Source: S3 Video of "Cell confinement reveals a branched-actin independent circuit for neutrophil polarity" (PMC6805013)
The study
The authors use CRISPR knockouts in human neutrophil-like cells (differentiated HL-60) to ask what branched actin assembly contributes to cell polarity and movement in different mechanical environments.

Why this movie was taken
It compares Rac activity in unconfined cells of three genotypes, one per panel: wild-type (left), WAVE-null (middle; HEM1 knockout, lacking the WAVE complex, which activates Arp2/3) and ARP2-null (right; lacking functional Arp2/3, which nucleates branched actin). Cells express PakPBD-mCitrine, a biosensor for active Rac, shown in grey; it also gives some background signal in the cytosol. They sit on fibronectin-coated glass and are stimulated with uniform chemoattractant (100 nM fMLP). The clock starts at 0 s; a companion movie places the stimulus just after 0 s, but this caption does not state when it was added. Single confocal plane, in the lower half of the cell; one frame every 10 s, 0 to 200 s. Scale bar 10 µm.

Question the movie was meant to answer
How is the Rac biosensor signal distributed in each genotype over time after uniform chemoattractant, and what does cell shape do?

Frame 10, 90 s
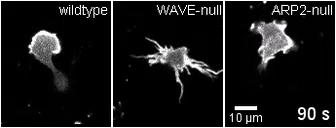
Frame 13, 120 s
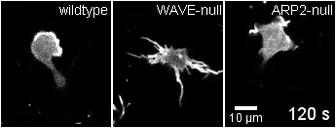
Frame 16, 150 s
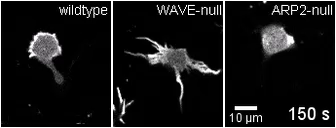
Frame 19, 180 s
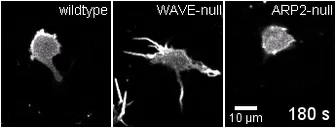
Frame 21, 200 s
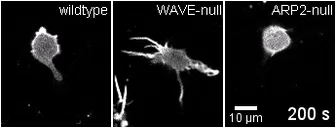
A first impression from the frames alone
A second, cell-wide recruitment pulse follows collapse of the single Rac cap. Frames: at 160 s the probe is concentrated in one cap, with a bright interior and little rim elsewhere. One frame later (170 s) the cap has shrunk, the interior is dimmer and a thin rim runs along most of the edge. The rim breaks into patches at 180 s, and by 200 s a bright cytosolic layer surrounds a dimmer, probably nuclear, region. This resembles a shorter replay of the first response (rim at 10-60 s, patches at 90 s, return to cytosol). Established: Rac circuits have positive feedback and delayed inhibition. Inference: without Arp2/3 the cell may re-fire globally under constant attractant, and the cap may be a stage of an excitable cycle, not a failed front. A small focus shift could mimic part of this.

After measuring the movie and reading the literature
Late partial Rac return in one Arp2-null cell
In one neutrophil-like cell lacking Arp2/3, the active-Rac probe, after gathering in one bright cap, briefly came back along about half of the cell edge, but this was weak and one-sided and was not seen to repeat in the other cells that could be measured.

What could not be tested comes first. The movie has one plane and no membrane or volume marker, so whole-cell Rac recruitment cannot be summed. The claim also needs repetition in other cells; that test was run and came out against it.

Cells lacking Arp2/3 answer uniform fMLP by activating Rac around the whole edge but do not keep one stable front. The first reader proposed that this cell, after its signal gathered into one cap, fired a second whole-cell pulse.

A late event is visible in this one cell. Between 160 and 170 s the cap shrinks, the interior dims 12% and a thin rim appears elsewhere. Raw lower-right edge brightness rises from 167 to 228. Relative to the interior, non-cap excess triples (1098 to 3454), but part of that comes from the dimmer interior: with fixed cut-offs the gain is 1.3 to 1.7-fold.

It is neither cell-wide nor a replay. Six of 12 sectors are bright, and the upper-left edge dims from 165 to 133. The rise is 15-21% of the first response, which lit the entire edge. Total in-plane signal falls 9%. At 200 s the bright layer around a dim disc resembles the rounded cell at 0 s, more likely geometry than the end of a pulse (inference).

A uniform focus step at 170 s is disfavoured, because the halo is steady and sharpening is one-sided. Tilt or lifting is not: the cell lost almost 40% of its area between 90 and 150 s.

In S4, a step with this signature occurs in 0 of 194 late frame pairs from ARP2-null tracks, while the rule finds the first response in 10 of 87 early pairs. Simple late re-rises (6 of 134 opportunities) do not clearly exceed the pre-stimulus rate (2 of 77) or wild-type (2 of 77). One S4 ARP2-null cell did show a slow, nearly whole-edge rise at 50-100 s, so late recruitment is not absent in the genotype.

The paper prints what appears to be this cell at 150 and 180 s, polarity 0.10 then 0.02, and plots a small late population rise near 150 s. I found no mention of a second pulse. The nearest opened paper, PMC10553818, says Rac oscillates in latrunculin-treated differentiated HL-60 cells.

My reading: shifting, weakly resurgent Rac in a retracting cell without a dominant front (0.6); geometry (0.28); global excitable re-firing (0.08); noise or display (0.04). The mechanism is untested.

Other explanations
1. Axial change: rounding, lifting, tilt or a focus step (about 0.28 as main cause; likely at 190-200 s). For: area loss, interior dimming, nucleus-like outlines, and one side brightening while the other dims, which a tilt could give. Against a uniform focus step at 170 s: outer halo steady, 0.038 to 0.042, and the upper-left does not sharpen; debris spot 10.1 to 11.2 (weak because compression can freeze faint spots). Local tilt or lift is not excluded.
2. Excitable, global re-firing (about 0.08). For: a visible edge rise more than 100 s after the first; latrunculin-treated undifferentiated HL-60 cells recover Rac responsiveness with a 90 s half-time. Against: half the edge, 15-21% of the first response, total signal falling, one event, 0 of 194 matching late steps in S4 ARP2-null tracks, and the movie ends at once.
3. Noise, bleaching or display artefact (about 0.04). The rise is spatially continuous and bleaching cannot create it; frame differences of 2.4-3.2 at 160-200 s show no duplicate frame.

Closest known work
Nearest opened: PMC10553818. It states that oscillatory Rac dynamics were previously observed in latrunculin-treated differentiated HL-60 cells, and measures a transient Rac response with a 90 s recovery half-time in latrunculin-treated undifferentiated cells. Same: Rac recurring or recovering in HL-60 with actin perturbed. Differs: all actin polymerisation blocked, optogenetic PI3K input, no Arp2 knockout. Left as new: only that one Arp2-knockout cell under fMLP shows a partial late edge rise.
PMC6805013 (source, opened): same cell and probe; reports lost unipolarity and prolonged Rac activity, not the 170 s rim.
PMC5015690, PMC4250826, PMC3204061 (cited there for oscillation or cytoskeletal block): tried, not in the open collection, known only through that sentence. PMC6413885, PMC6432713, PMC6926487: search openings only; excitable signalling networks, and ectopic Rac after loss of WASP, in other cells or probes.

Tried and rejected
First imaging script failed. The first S4 rule (rise of at least 0.2 after a fall) hit 5 of 10 ARP2-null, 5 of 14 WAVE-null and 0 of 15 wild-type cells; rejected as evidence because wild-type rims stay high and cannot re-rise. Counted per opportunity (single steps from below 1.2), late rates are ARP2-null 6 of 134, WAVE-null 6 of 104, wild-type 2 of 77, against pre-stimulus 2 of 77, 2 of 76 and 2 of 64: no clear excess. By eye most ARP2-null hits were local patches or touching cells; one was a slow, nearly whole-edge rise at 50-100 s, which counts somewhat for late recruitment in some ARP2-null cells.
Limits: the stricter signature rule was set from the S3 event, whose values come from two slightly different segmentations; it needs a one-frame interior drop, and panel-wide intensity dips at stimulus in the ARP2-null and WAVE-null panels may help it find the first response, so its 0 of 194 is moderate evidence. It would miss slow or very local events. S4 intensities are an approximate inverse of a colour table and saturate. Movies not naming ARP2-null cells were not opened.

